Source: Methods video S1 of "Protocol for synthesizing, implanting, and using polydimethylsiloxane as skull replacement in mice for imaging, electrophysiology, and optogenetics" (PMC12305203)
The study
The authors describe how to replace the skull over one cortical hemisphere of a mouse with a soft, transparent PDMS window, for imaging, injections and probe recordings.

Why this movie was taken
It is an example of wide-field calcium imaging through the window in a GCaMP6f mouse (Rasgrf2-dCre x Ai148D; indicator in excitatory neurons) shown a moving bar (10 cm/s, 6 Hz flicker, 3 s baseline, 25 trials) on a screen in the right visual field. Left panel: averaged calcium activity as a colormap. Right panel: the averaged calcium signal in original grey video format. Upper right inset: anatomical reference image, red square marking the region selected for analysis. The black box at top centre is not explained; it may display the stimulus. Only blue (470 nm) light was used, without alternating violet frames. Camera rate 30 Hz; playback speed, clock, colour scale and scale bar are not given.

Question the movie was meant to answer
Does the calcium signal in the imaged region change during moving-bar presentation, and if so where and when?

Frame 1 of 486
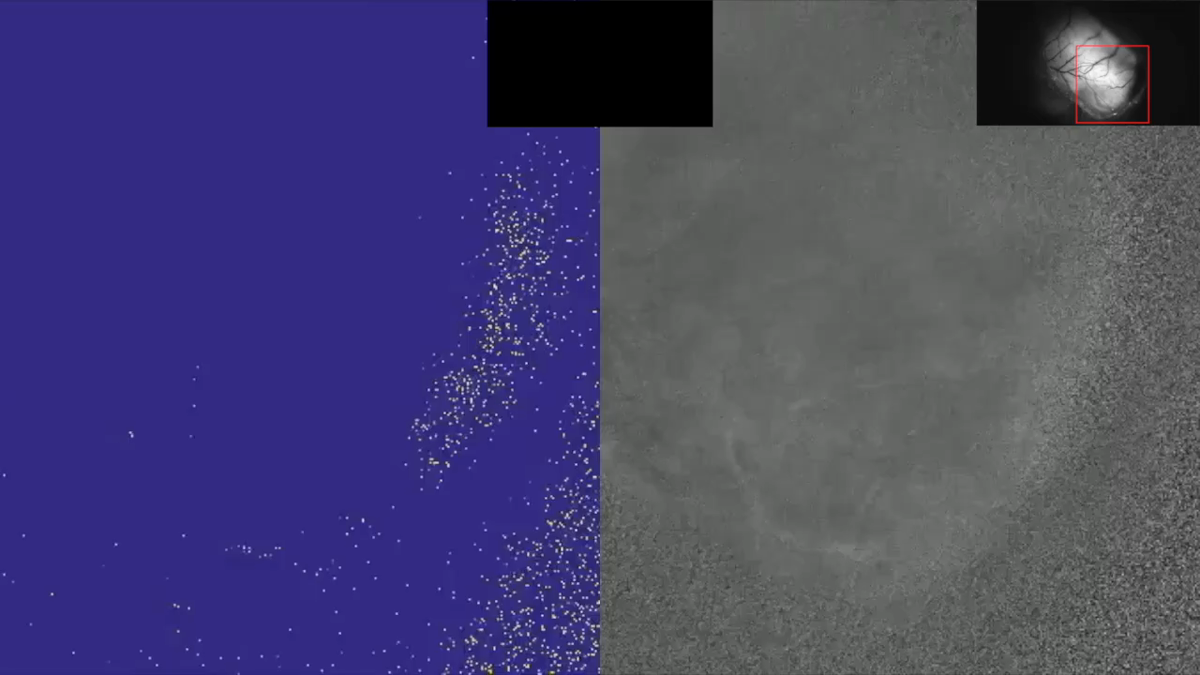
The system is the dorsal cortex of one hemisphere in a living mouse, viewed through a soft PDMS window. Its excitatory neurons carry GCaMP6f; in other work, Rasgrf2-dCre targets mainly layer 2/3 pyramidal cells. When these cells fire, calcium enters through voltage-gated channels, binds the indicator and raises its fluorescence within tens of milliseconds, with decay over a few hundred. Each pixel pools many cell bodies and much neuropil, so the movie reports population activity.

Signals from the right visual field cross to the left hemisphere, reaching visual cortex largely through the thalamus. Because neighbouring neurons there see neighbouring points in space, a moving bar should drive a shifting patch of activity in V1 and probably in higher visual areas. The experiment tests for that response.

For now the cortex appears to be at baseline: GCaMP6f signal is nearly even across the exposed tissue, with only weak mottling and no focal active patch. The black box is empty, consistent with no bar yet if it shows the stimulus. The speckle lies around and beyond the window margin, where little fluorescence makes normalised values noisy, so it is not neuronal firing. Faint curved lines probably follow vessels; with blue light alone, blood-volume changes remain mixed into the calcium signal.

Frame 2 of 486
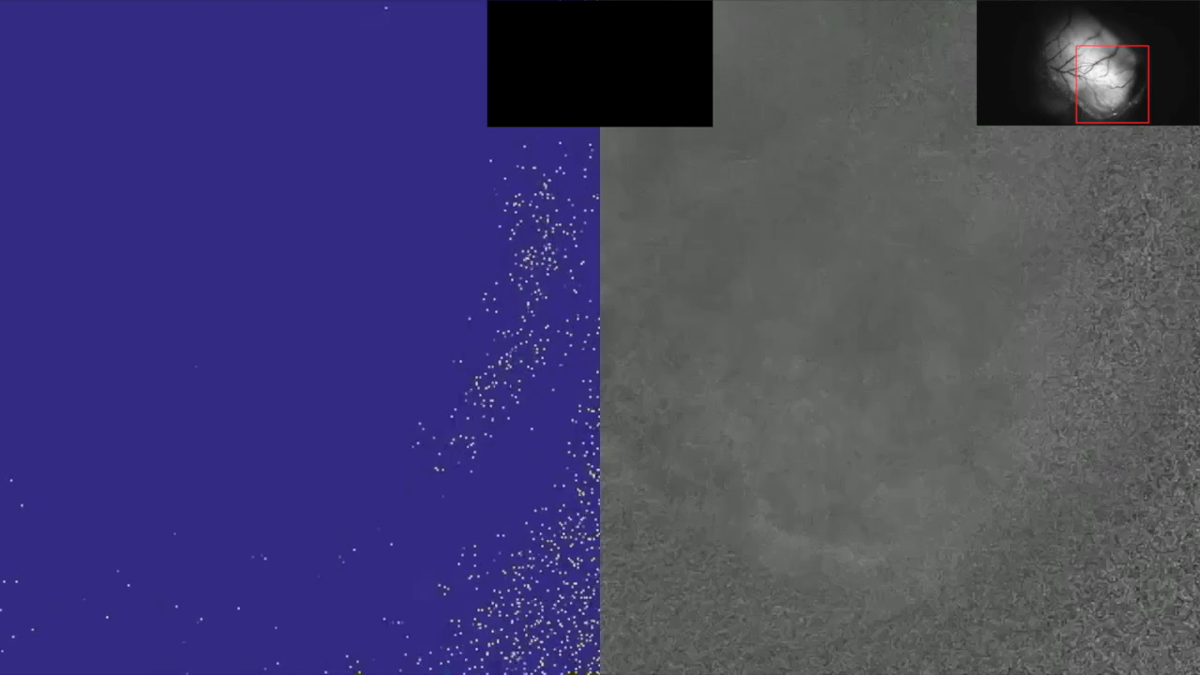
The cortex stays at baseline: no group of excitatory neurons has raised its GCaMP6f signal enough to form a focal patch, and the box that may show the stimulus is still empty. The weak mottling across the exposed tissue is slightly softer, but this is no more than flicker between neighbouring frames. If each movie frame is one camera frame, only about 33 ms has passed, less than GCaMP6f needs to decay after a burst of firing, so a real population response should carry over from one frame to the next.

The speckle around the window margin fails that test. Its individual points have rearranged while the dim band they occupy has stayed put, which supports the earlier reading of noise rather than firing. The curved, vessel-like lines are also fainter, probably through video compression, so they say nothing yet about blood flow.

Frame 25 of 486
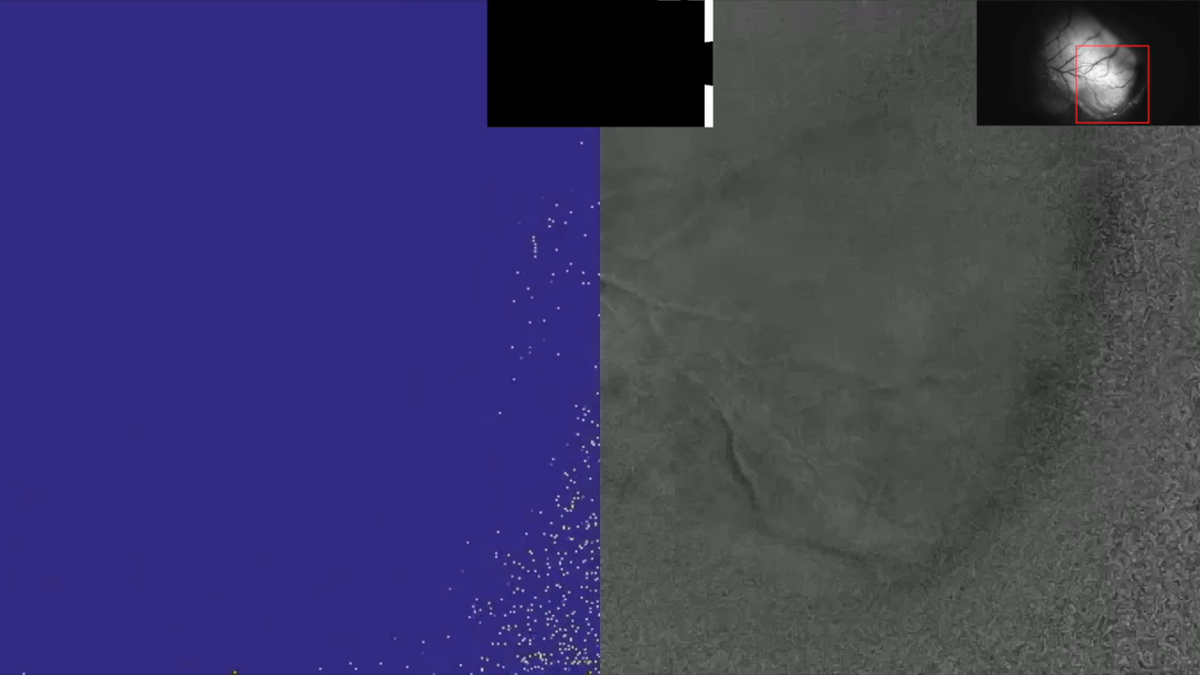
The visual stimulus has probably just begun, but the cortex has not yet answered with a focal calcium response. The box now shows a narrow segment of a checkered bar entering at one edge, with its light and dark checks reversed since it first appeared, as a flickering stimulus would do. No excitatory population shows a sustained, localised GCaMP6f rise; the faint brighter and darker areas that drifted through the baseline fade again and may be residual spontaneous activity left after averaging.

The cortex dims slightly, vessel outlines sharpen and the window margin darkens around this time. The margin starts to darken two or three frames before the bar enters the box, so, if the box is in step with the images, the bar did not cause it. Paired light and dark vessel edges suggest that the brain shifted slightly, perhaps as the animal moved; blood-volume change could add to the dimming, since blue light alone cannot separate it from calcium.

The bar arrives well before 90 frames, so either the 3 s baseline is trimmed or the movie is temporally compressed; my earlier 33 ms per frame is uncertain.

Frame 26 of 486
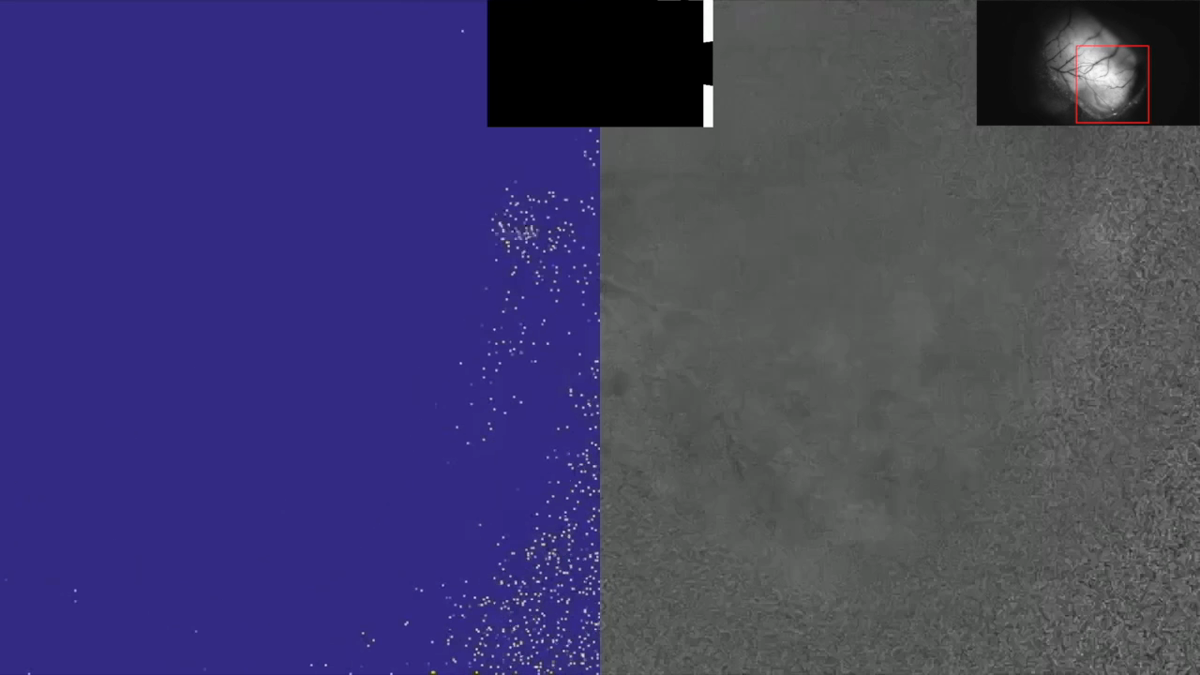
The cortex still shows no focal visual response; what changed is that the dimming around bar onset reversed across the whole field within one frame. Excitatory neurons could not easily produce this pattern: the tissue brightens together, the paired vessel edges nearly vanish, and the dark band along the window margin gives way to a slightly bright one. Brain movement that returns toward its reference position would explain all three at once, though a brief change in illumination could add to the overall brightening.

The bar has advanced only a sliver with its checks unchanged, so little time has probably passed. Blood volume usually changes over hundreds of milliseconds to seconds, which makes my earlier suggestion that it contributed to the dimming less likely.

Faint pale patches remain in the exposed cortex, but they are no stronger than the baseline mottling. The denser speckle at one part of the margin coincides with the edge brightening, so it is probably noise pushed above the colour threshold rather than local firing.

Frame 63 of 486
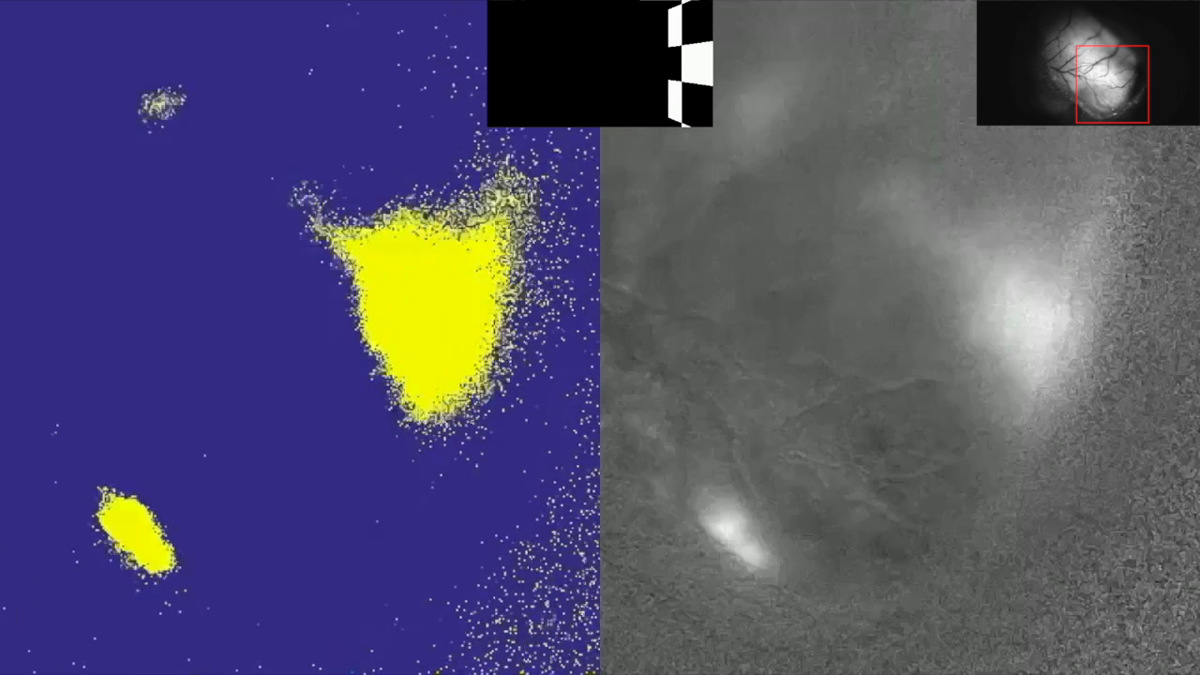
The cortex now answers the bar: excitatory populations raise GCaMP6f fluorescence in a large patch toward the window margin, a smaller elongated patch well apart from it, and a faint third site. All three appear in both views, with smooth edges unlike the margin speckle. They follow neither vessels nor the rim, so firing explains them better than the brain movement suggested by the sharp vessel outlines just beforehand.

Separate sites would fit one visual location reaching V1 and higher areas, each with its own map in mouse cortex. The large patch is possibly V1, but the window's orientation is not given. Scattered light and neuropil probably broaden the patches.

The response comes late but abruptly. The bar widens for about 40 frames without any focal signal; then the large patch appears, the elongated patch follows about a frame later and the third site two frames after that, an order that may only reflect their strength. The checks reverse every four or five frames. If the stated 6 Hz means six reversals per second, each frame is about 40 ms and the wait about 1.6 s. Cortical latency is typically well under 200 ms, so the bar probably had to reach receptive fields represented here, or drive enough of them.

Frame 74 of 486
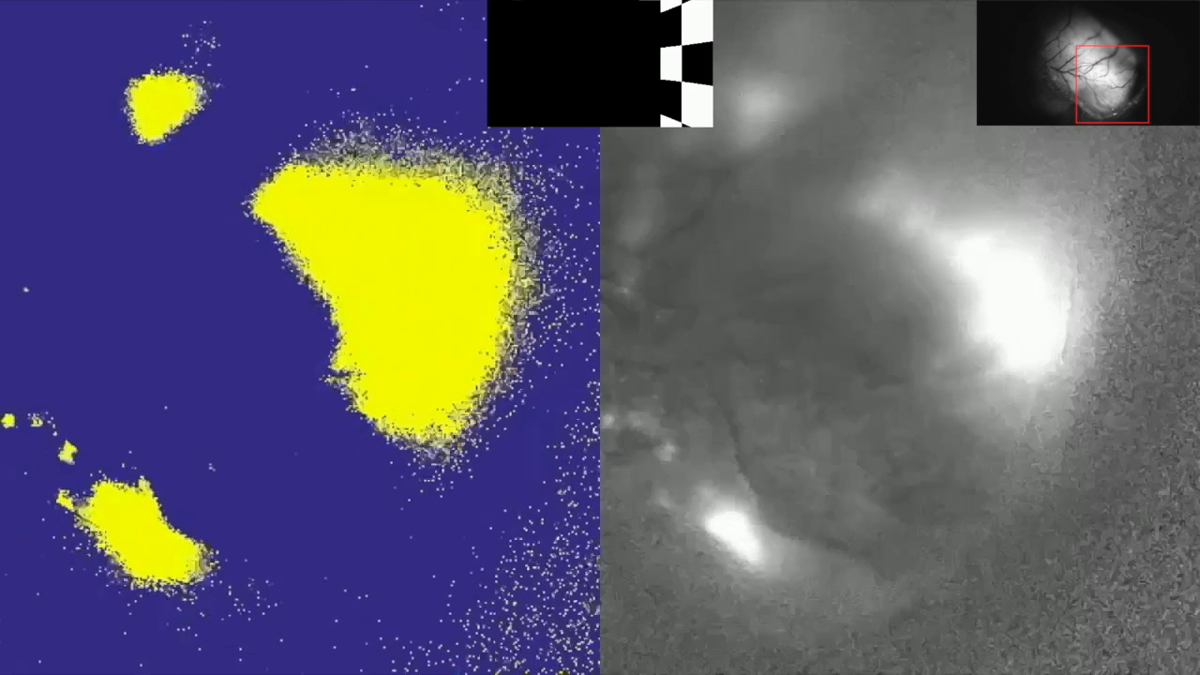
The excitatory populations that began answering the bar about ten frames ago are now responding more strongly, with more tissue joining around them. The large patch brightens over nearly the same core and broadens fastest at first, then more slowly. Its core soon reaches the brightest value the display can show, so further strengthening there would be hidden. Much of the apparent spread is probably rising GCaMP6f signal crossing the colour threshold, not activity travelling through the cortex. The arm away from the margin was already faintly raised and has filled in, so it may be a neighbouring higher area or another part of the same map.

The third site, previously barely detectable, is now a compact patch in both views, which strengthens the case for several visual areas responding together.

The bar widens only slightly while its checks keep reversing at their regular pace, so continued drive, newly stimulated receptive fields and summed calcium could all contribute. Around the elongated patch, dark vessels border the new glow and small beads appear nearby; vessel absorption or movement may shape these, so I would not call the beads separate areas.

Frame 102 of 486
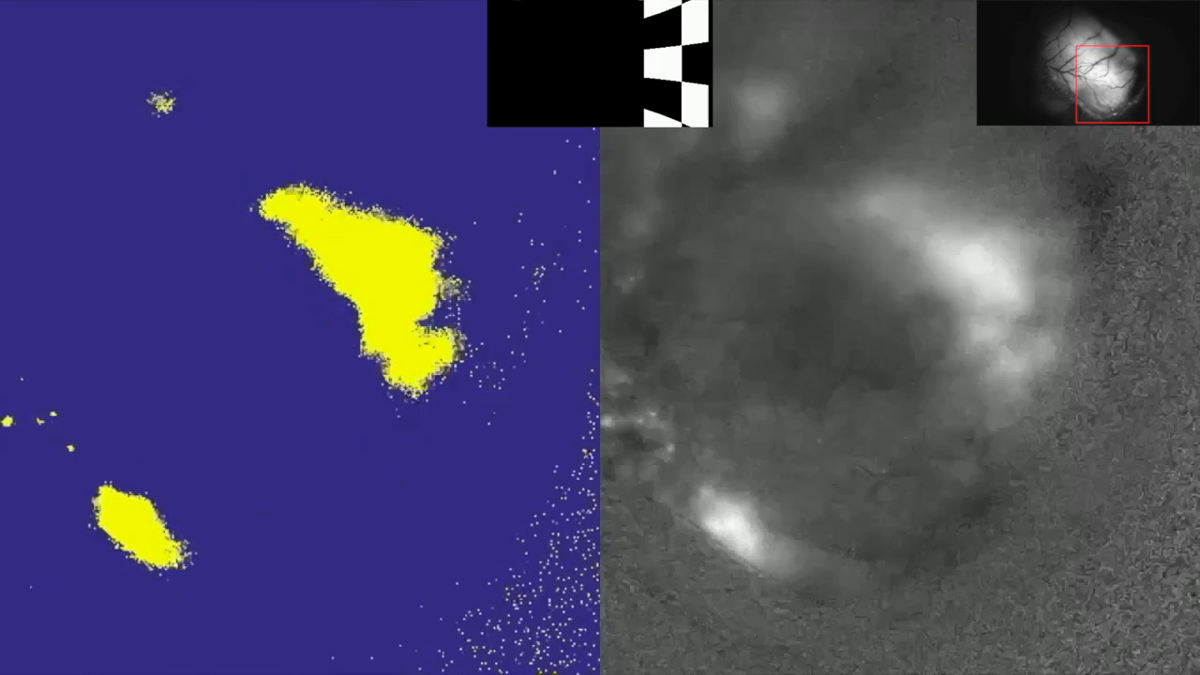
The excitatory populations reach their widest spread about ten frames into this interval, then their calcium response declines although the bar is still present. The core of the large patch sits at the display's ceiling until then, so its true peak and the start of its decline could be earlier than they look. The core nearest the window margin fades first, leaving the strongest GCaMP6f signal nearer the arm. The third site falls almost to the colour threshold, while the elongated patch narrows but stays bright.

A transient response that adapts, helped by cortical inhibition, would fit falling signal under continued drive. The core's shift could also be retinotopic, as the bar advances and, by the end, its trailing edge may just be entering. One pass cannot separate these.

Part of the last, steep drop may not be neuronal: the margin darkens as it did near bar onset, suggesting movement, and slower blood-volume absorption could add to it. The decline began before that darkening, however. Vessel outlines sharpened twice and faded while the patches persisted, so movement probably shapes their edges and the spurs beside vessels rather than creating the response.

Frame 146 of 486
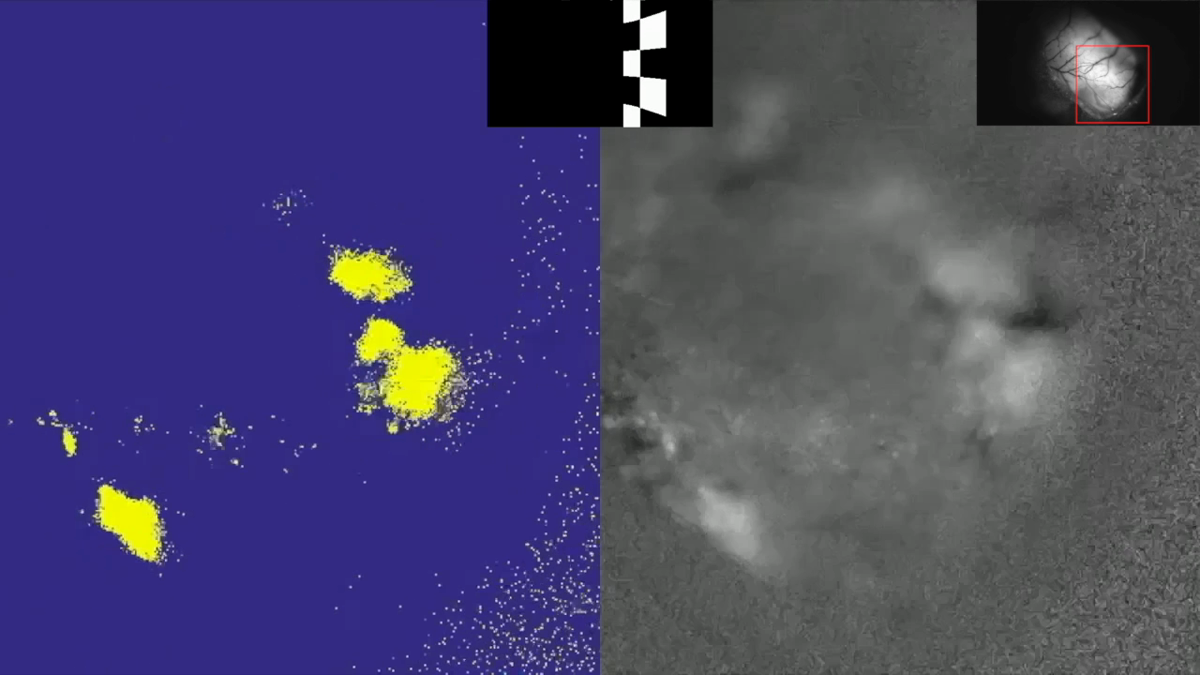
The excitatory response is withdrawing unevenly while the checkered bar is still crossing the box, its trailing edge well inside. GCaMP6f signal first falls a little further, recovers partly over about 20 frames, then drops quickly late in the interval in the arm and upper part of the large patch. The lower lobe persists and becomes at least as bright as what remains above. The elongated patch dims, and the third site falls below threshold, though it stays faintly visible.

The recovery separates two parts of the earlier steep drop. The arm and upper patch regain nearly all they had lost as the margin and quiet cortex brighten with them, so their dip was largely field-wide, probably from movement or blood absorption. The core nearest the margin regains only about a quarter of its loss, and the elongated patch little. Those losses were local and probably neuronal, as expected if the bar had passed the receptive fields there.

The later shift is also hard to explain by uniform dimming, since neighbouring regions changed differently. The bar may have left the receptive fields of the upper neurons while still driving the lower ones, or the upper ones may adapt faster. A dark streak deepens between the lobes; vessel displacement or increased blood absorption could cause it, so their separation does not prove two areas.

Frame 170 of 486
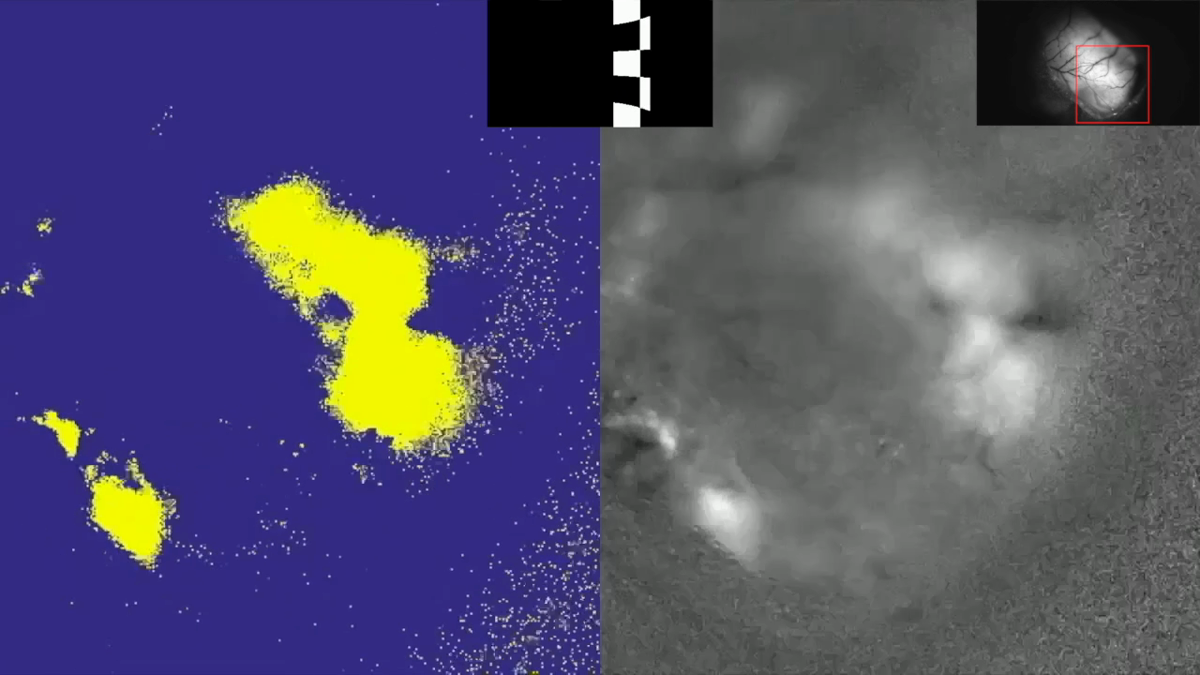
The excitatory populations respond again while the checkered bar continues its crossing, so the withdrawal in my last note was a dip, not the end of the response. The lower lobe recovers first and reconnects with the upper patch. The upper patch and arm then surge within a few frames as the lower lobe briefly shrinks, before both lobes strengthen together. The distant elongated patch also regains a bright, compact core, while the third site stays faint.

This return weakens persistent adaptation, and a simple exit of the bar from the upper neurons' receptive fields, as causes of the dip. The checks reverse every four or five frames through the dip and the surge alike, so a reversal cannot set their timing. Newly reached receptive fields are plausible, because signal appears along the inner side of the arm where none had crossed threshold before; recovery from inhibition is another possibility.

Vessel outlines sharpen twice, putting thin vessel-shaped traces into the calcium map, probably through movement. The final surge continues as those outlines fade, and quiet cortex and the margin hardly brighten with it, so neuronal calcium better explains it. The lower lobe's brief dip, crossed by a vessel line, is less certain.

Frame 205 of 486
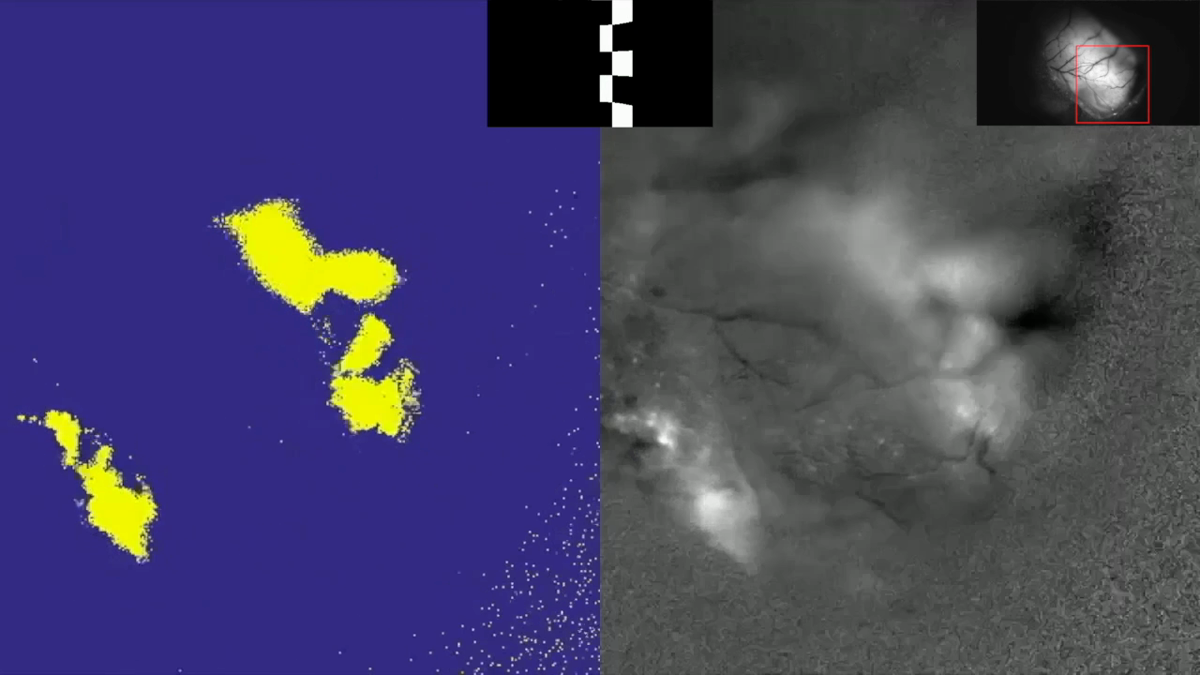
The excitatory populations complete their second surge, hold near peak, then appear to withdraw late in the interval while the bar continues crossing mid-box. The arm, upper patch and lower lobe first merge into one active band, and the elongated patch joins the small spots beside it. This second peak covers about a fifth less cortex than the first and is dimmer at the margin, but it extends farther inward. Newly reached receptive fields remain plausible, since some of this tissue had not responded before.

The final drop is steep, but I would not read all of it as neurons falling silent. The margin darkens, its speckle thins, and branching vessels sharpen even in unresponsive cortex. These vessels appear mainly as dark lines, without the paired bright edges of the earlier movement episodes. Fuller vessels absorbing more light fit that better than a sideways shift; in other mouse cortex, vessel dilation dims the fluorescence of surrounding cells (PMC12119086). The lobes break apart along vessel lines, while calcium signal remains visible on both sides.

The dark spot beside the upper patch deepens gradually before the vessels sharpen. Blood volume rising after activity could absorb more light there too, although slow displacement of a vessel is also possible.

